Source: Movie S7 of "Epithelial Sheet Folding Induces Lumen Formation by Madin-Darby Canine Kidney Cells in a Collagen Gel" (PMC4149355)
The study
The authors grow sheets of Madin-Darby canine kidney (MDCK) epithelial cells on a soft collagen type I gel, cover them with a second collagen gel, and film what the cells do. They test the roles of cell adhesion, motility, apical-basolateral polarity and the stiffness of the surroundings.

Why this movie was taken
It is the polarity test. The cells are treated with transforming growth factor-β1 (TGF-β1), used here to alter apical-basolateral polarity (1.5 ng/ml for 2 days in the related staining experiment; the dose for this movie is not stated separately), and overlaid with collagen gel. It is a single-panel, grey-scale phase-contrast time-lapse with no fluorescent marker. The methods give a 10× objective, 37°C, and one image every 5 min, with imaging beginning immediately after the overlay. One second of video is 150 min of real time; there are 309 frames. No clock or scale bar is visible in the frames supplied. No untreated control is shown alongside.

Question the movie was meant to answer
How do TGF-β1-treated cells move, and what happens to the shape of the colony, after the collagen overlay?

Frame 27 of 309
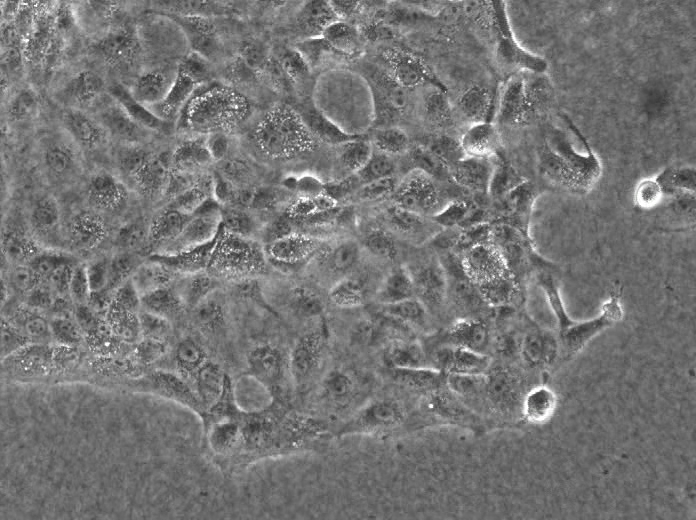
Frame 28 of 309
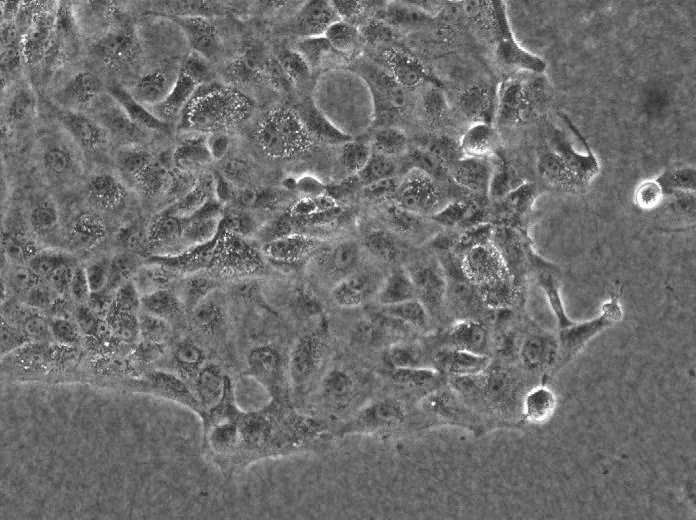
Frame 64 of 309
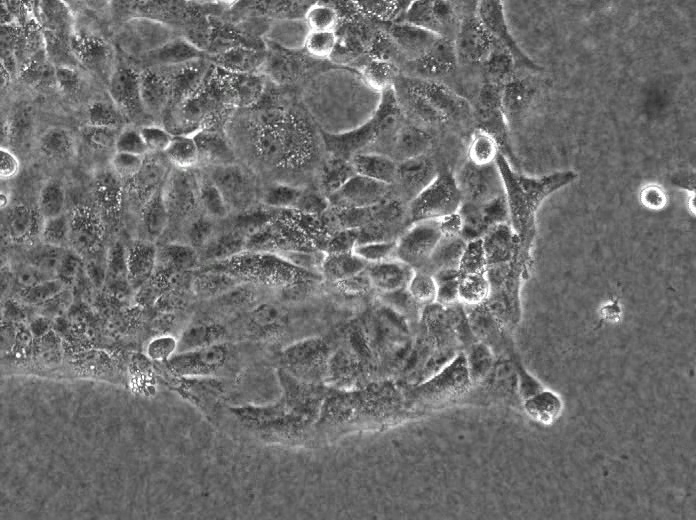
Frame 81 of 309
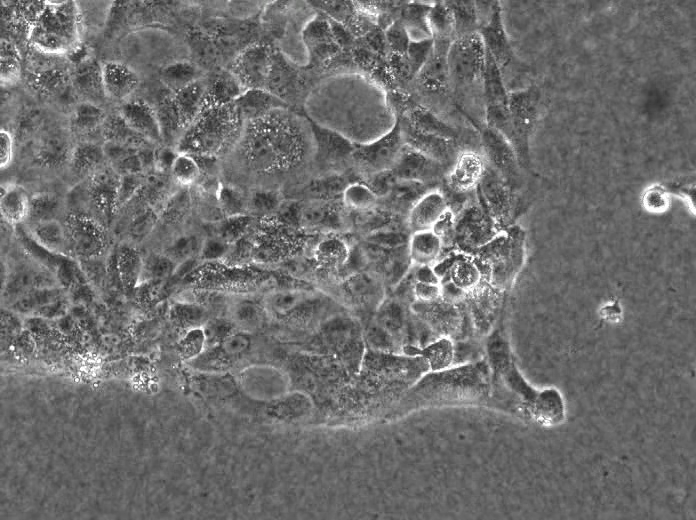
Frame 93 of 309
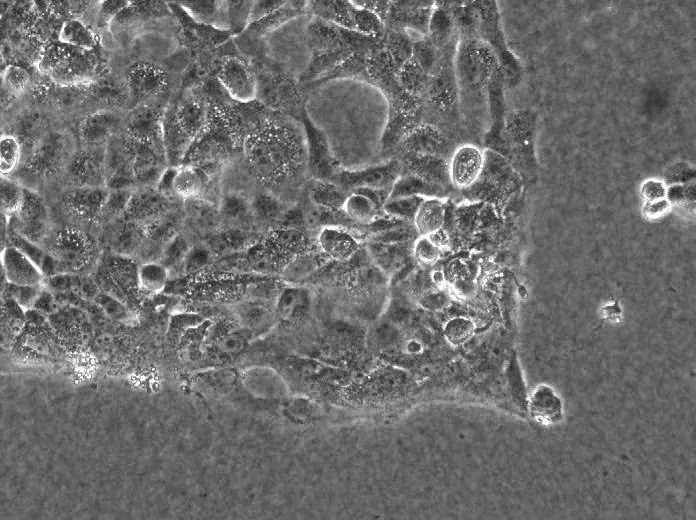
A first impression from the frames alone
Inner gaps change shape and size but keep nearly the same position for about 20 h or more. By eye, the lower oval stays at nearly the same place from frame 18 to about frame 247, including its opening and re-enclosure. The original large gap stays centred on almost the same spot from frame 18 to frame 309. Over the same period, bordering cells round, spread and are replaced in outline. Holes set only by shifting traction could be expected to drift. A fixed position suggests (inference) a local matrix feature, such as poor contact with the overlay, a pit, bubble or less adhesive patch, or a fluid pocket pinned between the gels. A sheet with almost no net displacement could also hold holes in place.

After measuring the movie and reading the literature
One hole stayed put in a moving sheet
In one film of drug-altered kidney cells between two collagen gels, one of four holes in the sheet clearly kept a bare spot at a fixed place for over 24 hours while cells slid past it; a smaller hole near the edge shifted by about two thirds of its width, and why the first stayed is untested.

What cannot be answered comes first. The film has no collagen, fluid or force signal, there is no second TGF-beta1 movie, and I did not model how far an unpinned hole would drift by chance. The cause of any fixed position is therefore untested.

What is seen: one of four gaps in this field is clearly fixed. The large gap is open at frame 1 and a small core stays bare in 309 of 309 frames, about 25.7 h. Its area varies about six-fold, as its right and lower edges swing out and back (kymographs). The microscope field is steady in two of three patches; the third failed to register.

The sheet round it is not still. Thirty of 30 nearby tracers shift 31-102 px between frames 18 and 309, against 11 px net for the gap. One tracer was checked by eye: a granular neighbour slides 52 px past the gap. So the large gap is not simply carried by the cells around it. Tracer errors add up and the centroid tracker favours stillness, but the bare core, the kymographs and the granular cell do not depend on the centroid tracker.

The other gaps count against a general claim. The lower gap does open to the outside and become partitioned again, but it shifts 18 px net, about two thirds of its diameter, beside 10 tracers that moved only 2-36 px; its centre was not bare throughout. The upper gap shifts about 30 px. The fourth oval cannot be followed with certainty.

Nothing visible marks a special matrix feature. The gap interior shows stationary gel-like streaks and has the grey level of one gel patch, although a second gel patch ended darker and texture correlation was inconclusive. A bubble is unlikely; a shallow pit, a poorly adhesive patch, a fluid pocket or a collagen plug is not excluded. The simplest reading, held at about one half, is a plain hole whose edge cells neither close it nor drive it sideways.

The four other movies opened have no TGF-beta1 and show no lasting holes, so they are no test. The paper shows the same gaps unmarked in Fig 5B and describes only random motion without folding; Fig S7 adds no gap data. Long-lived holes in MDCK sheets on soft gels are already described. What is left is one well-measured fixed hole: a modest new example of a known kind.

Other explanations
1. Local matrix feature (pit, less adhesive patch, collagen plug cast in a pre-existing hole): about 0.25. For: core never covered, displacement saturates. Against: no distinct rim seen; the lower gap's interior looked like outside gel when it opened; cells covered most of the large gap's initial area (2383 px at frame 1 to about 630 px); 3 of 4 gaps are not clearly fixed.
2. Fluid pocket between gels: about 0.15. Phase contrast cannot separate liquid from collagen above a hole. Gel-free spaces occur in the authors' Figs S10 and S11, in other conditions.
3. Static sheet holding the hole: about 0.05 for the large gap (30 of 30 nearby tracers moved more); quite possible for the lower gap (10 tracers, 2-36 px).
4. Air bubble: about 0.02; grey level near that of gel and outline follows cell edges.
5. Stage or display artefact: about 0.02.

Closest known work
Nearest: PMC13469578 (opened at passages). It states that MDCK monolayers on soft polyacrylamide form holes spontaneously (its ref 20, not opened), some long-lived (about 7 h or more), and its simulated holes can last a whole run. Same: MDCK, soft support, persistent holes. Left as new: only that one hole in a TGF-beta1-treated, collagen-overlaid sheet kept a fixed bare core for about 25.7 h while cells moved past it; hole position was not reported in the passages I read.
PMC4309897 (opened at passages): keratinocyte gaps over non-adherent patches close in about 12 h with fluctuating perimeter; it cites Kim et al. (not opened) for sheets that envelop but never invade non-adherent islands. Same: slow, fluctuating gap. Differs: imposed patch.
PMC4510701 and PMC13404738: search abstracts only, not opened.
PMC4149355: the source, opened at passages.

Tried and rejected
Stage drift as cause: rejected. Texture correlation as proof of bare gel: inconclusive; gap cores -0.2 to 0.7, outside gel -0.4 to 0.9. Automatic search for all gaps: flat cells gave false positives, so not used for counts or lifetimes. The lower core's grey level (about 125 at frames 31-70 and 231-240) did not match gel, because the fixed patch then lay on cell or halo (inference). A cv2 call failed. The last frame of S1 is black and was ignored. My earlier wording that cells hardly advance at any edge is withdrawn: outer-edge motion was seen only in a persistence map, not measured. No calibrated size: no scale bar in the movie.

